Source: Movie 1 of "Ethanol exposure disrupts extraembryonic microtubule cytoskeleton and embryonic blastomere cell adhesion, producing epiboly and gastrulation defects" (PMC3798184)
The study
The authors expose zebrafish embryos to ethanol from 2 hours post fertilization (hpf) and examine cell movements, adhesion, cytoskeleton and gene expression during epiboly, when blastomeres spread over the yolk cell, and gastrulation.

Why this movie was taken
To follow single deep cells in the most external epiblast layer. The embryo, probably an untreated control, was injected with FITC-labeled histone-1 (green, nuclei), mounted in agarose and imaged by confocal microscopy at several focal planes every 2 min, from 4.5 hpf. DIC (grey) and fluorescence are combined in one panel. The same sequence plays three times: unmarked, with outlines (solid, upper layer; dotted, lower layer), then with added text. The printed clock appears to be h:min:s and restarts with each repeat. No scale bar is seen.

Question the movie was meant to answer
How do individual cells behave, extend protrusions and position themselves between layers over time?

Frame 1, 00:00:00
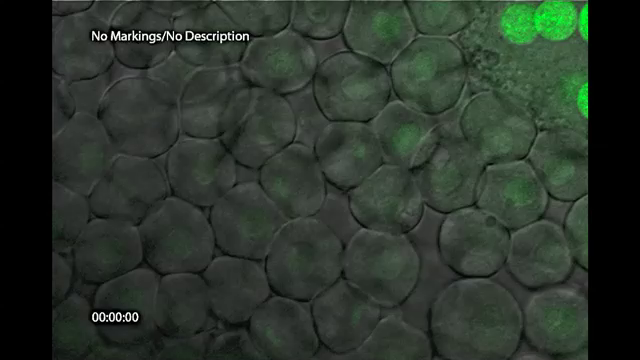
The movie shows the blastoderm of a zebrafish embryo at about 4.5 hpf, as epiboly is beginning. In other work, three tissues cooperate here: a thin enveloping layer covers the deep cells, and the yolk syncytial layer, a shared cytoplasm with many nuclei, lies beneath them and at their margin. As the blastoderm thins and spreads over the yolk, deep cells extend protrusions, adjust E-cadherin adhesion and intercalate radially; tracking of whole embryos found moves toward and away from the surface about equally common [PMC3744077]. The experiment follows individual cells in the outermost epiblast to see how they probe, move and change layers, the behaviour that ethanol may disturb.

At this moment the deep cells form a loosely cohesive population rather than a sealed epithelium. They are rounded, flattened only where they press against neighbours, and separated by fluid-filled interstitial gaps. Overlapping outlines suggest cells stacked at different depths, the arrangement radial intercalation would act on. FITC-histone marks most nuclei only faintly, but two adjoining cells each hold a compact bar of chromatin, placed away from their shared border, as sisters finishing mitosis would. Much brighter, crowded nuclei lie in granular cytoplasm without visible cell borders, probably the yolk syncytial layer, which would place the blastoderm margin beside them. The largest, roundest cell shows little nuclear signal and may be preparing to divide, but a single frame cannot establish this, or any migration.

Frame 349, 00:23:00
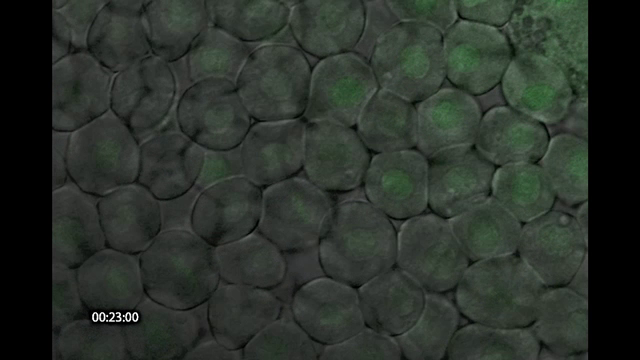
The outer deep cells are adding members by both intercalation and division. The largest round cell, with no distinct nucleus, elongates at 7 minutes and is two separate cells by 8 to 9, one with condensed FITC-histone. At 23 minutes two round cells far from the margin carry straight chromatin bars, so further mitoses are under way.

Near the margin, one cell first shows as a small wedge between neighbours, at about 11 minutes. By 15 minutes it presents a full outline and a bright nucleus, which it keeps at 23 minutes. It has probably moved up from a deeper layer, although a focal shift could exaggerate its entry. Two cells beside it carry round, lumpy bodies that are much fainter by 23 minutes; these could be blebs, vesicles or overlying fragments, and do not by themselves show probing. Elsewhere, nuclei seen in gaps between cells suggest deeper cells still lie beneath.

The blastoderm shifts toward the yolk unevenly: cells near the margin move about three-quarters of a cell diameter, cells four to five rows back about one-third. Rotation of the whole embryo should move neighbours almost equally, so the outer layer is probably also stretching, as epiboly requires. The bright, probable syncytial nuclei move the same way and leave view by about 21 minutes.

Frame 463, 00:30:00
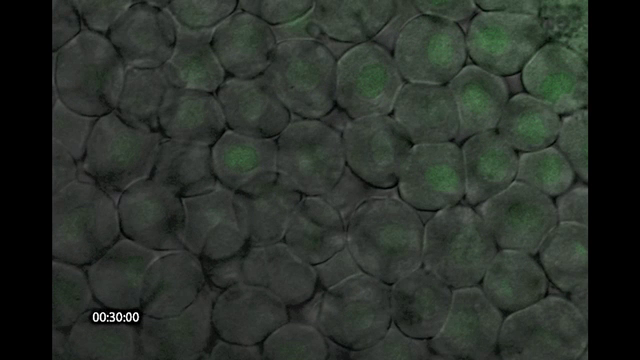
Deeper cells are still joining the outer epiblast while others in the same layer divide. Away from the margin, one cell shows at 23 minutes only as a FITC-histone nucleus in a gap between neighbours. It stays wedged there until about 25 minutes, has a squared outline by 27, and at 30 sits as a full member of the sheet with a brighter nucleus. A neighbour with only a faint nucleus in a gap at 25 has a nearly complete outline by 27 to 28, and others close by do the same. Contacts with overlying neighbours probably have to yield before such cells can spread, though adhesion is not shown.

The two round cells with chromatin bars at 23 minutes split: they become two-lobed at 25 with condensed chromatin toward one end in view, and are separate daughters by 26. The rounded, overlapping contours left there come largely from these daughters, some of which lie partly beneath neighbours or out of focus.

Nearer the margin, one large cell loses its clear nucleus, rounds up, and at 28 pinches in two with compact chromatin in each half; by 29 there are two cells. Its neighbours become more polygonal and an interstitial gap narrows, consistent with tighter packing. The shift toward the yolk continues almost evenly across the cells, so in this interval it cannot be separated from embryo rotation.

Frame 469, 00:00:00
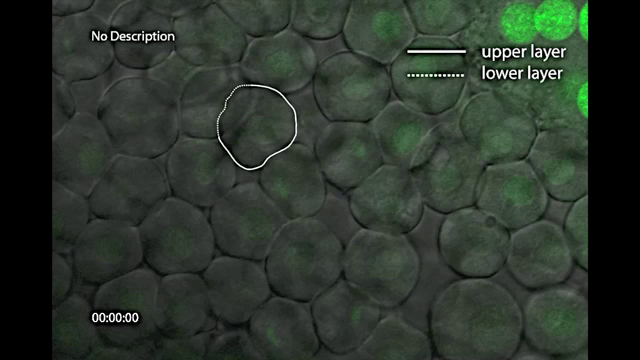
The embryo has not loosened again. The film has returned to about 4.5 hpf, so the wide interstitial gaps and bright probable yolk syncytial nuclei belong to the starting state, and nothing here follows the 30-minute view.

The replay adds the authors' reading of one deep cell, set several cells back from the margin. Most of its border is assigned to the upper layer, but the edge facing away from the margin is drawn as lower, where a neighbour's faint contour overlaps it. This cell therefore seems to span two depths, with part of its body tucked beneath a neighbour. This supports the earlier suggestion that overlapping contours mean stacked cells. It also shows that layer membership can be partial: a loosely adherent cell can hold a place in one layer while part of it reaches under another cell. Its wavy outline may reflect shallow protrusions or deformation by neighbours. Whether the cell is rising, sinking or merely probing cannot be told yet.

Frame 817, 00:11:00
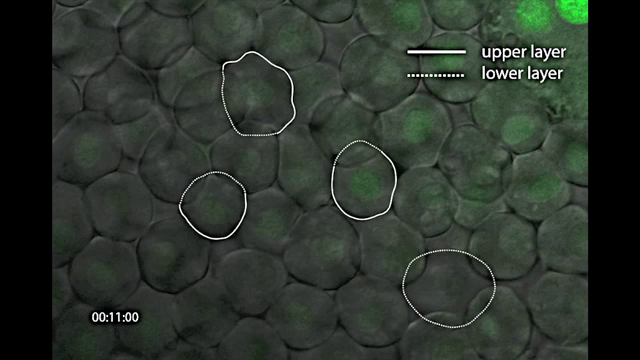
Deep cells are rising into the outer epiblast layer, and each seems to enter one part at a time. Between about 4 and 7 minutes, neighbours near the centre separate and leave an interstitial gap. By 8 to 9 minutes a cell outlined wholly as lower lies beneath it; at 11 most of its border is upper, with one edge still under a neighbour. Its FITC-histone nucleus roughly doubles in brightness between 9 and 11 minutes, just before and as its border rises, probably because it enters the focal plane. A second cell stays lower from 5 to 9 minutes, then is also partly upper. A third remains lower from 6 minutes, beneath a gap that was already open at the start, so an opening alone does not guarantee prompt entry. Local loss of E-cadherin contacts could provide access, but adhesion is not shown.

The first outlined cell stays mostly upper while its border bulges and elongates, and its lower portion extends to another edge. This shows that its overlap with neighbours is changing, but not yet whether it is rising, sinking or probing.

The largest round cell, next to the third cell's gap, divides: it is intact at 6 minutes, elongated at 7 and cleft into two at 8, with condensed chromatin in one daughter.

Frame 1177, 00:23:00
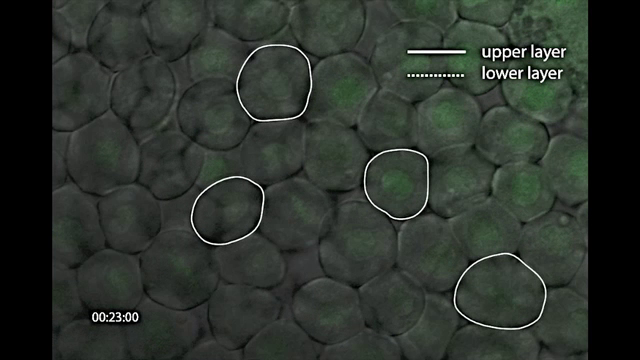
All four outlined deep cells now belong wholly to the upper layer. The authors chose these cells, so this is not a count of direction; in other work, moves toward and away from the surface were equally common [PMC3744077]. The central cell and the one farther from the margin complete their entry first, mostly by 13 minutes and fully by 17. The cell that was entirely lower at 11 minutes is still drawn as lower at 18, mostly upper at 19, and has a full outline by 23. Its rise is more gradual than the change of outline: from about 13 minutes its nucleus becomes visible and the neighbours' edges lying over it shrink to thin rims by 17. Overlying contacts may have to withdraw before a cell can rise, though adhesion itself is not shown. By 23 it has widened by roughly a tenth in area since 19, and its nucleus has lost its clear edge, as happens before mitosis.

The first outlined cell is also rising: its tucked edges become upper by about 14 to 15 minutes. Its border keeps deforming, with a small bulge at 17, then rounds out by 21 to 23.

An unmarked cell also fills the gap beside the late riser between 15 and 23 minutes, separating two former flanking neighbours. Such insertions would add cells to the outer layer and help it spread.

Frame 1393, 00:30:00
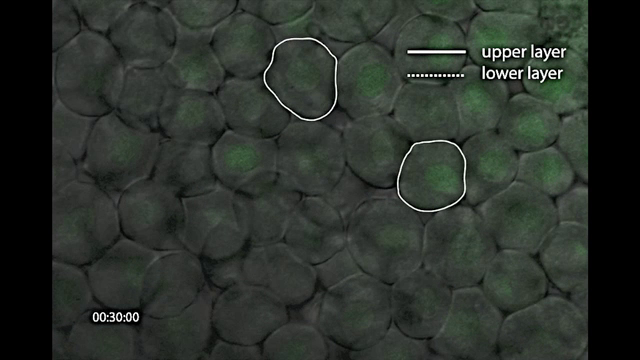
Outer-layer membership holds, but the cells keep remodelling their borders, and one of them divides. The central cell and the first outlined cell, farther back, both stay upper through 30 minutes, with no lower edge drawn. The central cell pushes out a short-lived point on the side away from the margin at 28 minutes and then rounds off, while its FITC-histone nucleus lies off-centre. Protrusion, cortical tension and pressure from neighbours probably still shape cells after entry.

The other two marked cells lose their outlines, which does not show that they sank. The late riser, large and with little nuclear signal, rounds up by 27 minutes and pinches in two at 28, with compact chromatin in each half; by 29 its daughters are separate. So this cell entered the outer layer and then divided there, replacing one upper cell with two.

The cell farthest from the margin draws out a tapered end at 26 to 27, beside an unmarked cell entering the sheet. By 30 it still shows a single nucleus, and its contours overlap those of its neighbours. It has therefore not visibly divided, and has probably come to lie partly over or under them again. The rounded lobes close to it belong largely to the daughters of two unmarked cells that divided at 24 to 26 minutes.

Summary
The zebrafish blastoderm at about 4.5 hpf behaves as a loosely cohesive, layered cell population that gains outer-layer cells by intercalation and by division. In other work, radial intercalation thins it as it spreads over the yolk. Rounded deep cells begin stacked, with fluid-filled gaps between them, beside bright nuclei that probably belong to the yolk syncytial layer. The authors' outlines place one cell across two layers at 0 minutes. By 10 to 11 minutes lower cells enter the outer layer part by part; two complete entry by about 17 minutes, and a third, drawn as lower until 18, is fully upper by 23. Several unmarked cells also insert, one near the margin at 11 to 15 minutes and others away from it at 24 to 30. At least four cells divide in view: one at 7 to 8 minutes, two at 24 to 26, and the late riser itself at 28. Up to 23 minutes cells near the margin move toward the yolk about twice as far as those four to five rows back, so the layer probably stretches; embryo rotation could add a shared drift.

The printed clock advances one minute per image. The stated 2 min interval and 4.5 to 5.5 hpf span fit the 31 images better, so real durations may be about twice the clock times given here.

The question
The movie answers this partly. Positioning is clearest: at 11 minutes marked cells are partly or wholly lower, and by 23 all four are upper. Two are still outlined as upper at 30; one has divided, and one overlaps its neighbours. No marked cell is drawn sinking, but the authors chose these cells, and whole-embryo tracking found moves toward and away from the surface equally common [PMC3744077]. In the third repeat the authors label the central cell: "LP extends up" at 11 minutes, "cell intercalates" at 13, "LP extends laterally" at 16 and "RI event complete" at 17. LP probably means lamellipodium and RI radial intercalation. Membrane and actin are unlabelled, so blebs, active protrusions and compression by neighbours cannot be distinguished here, and focus may affect layer assignments.

This embryo is probably the control. The paper's companion film, probably the ethanol-treated embryo, has more ragged outlines and labels such as "extension stagnates" and "No RI", though one marked cell there does intercalate. One embryo of each cannot establish an ethanol effect.

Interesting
First, cells can wait beneath neighbours for many minutes. The late riser's outline switches layer abruptly, but the overlap above it shrinks gradually from about 13 to 18 minutes. Withdrawal of overlying contacts may set the pace. I am fairly sure of the timing but unsure of the cause; imaging E-cadherin and membranes in three dimensions, then altering adhesion in single cells, would test it.

Second, a newly intercalated cell divides within the outer layer, so intercalation and division add cells to the same sheet. In other work, blastoderm divisions reduce cell contacts and loosen the tissue [PMC8055543], yet deep-cell divisions are dispensable for early blastoderm doming [PMC5364273]. Here the gap above the late riser was open before its neighbour divided, so division did not create it. The divisions are clear; any help they give to intercalation is speculative, and blocking mitosis while tracking cells would test it.

Third, FITC-histone is generally brighter in nuclei near the margin than farther away, and brightest in the probable syncytial nuclei. One cell rising far from the margin has a nucleus that stands out as sharply as those near it, so position alone does not set the signal. Depth, cell-cycle state or unequal inheritance of injected protein could all contribute; comparing z-stacks with a uniformly expressed histone reporter and a DNA stain would separate these.

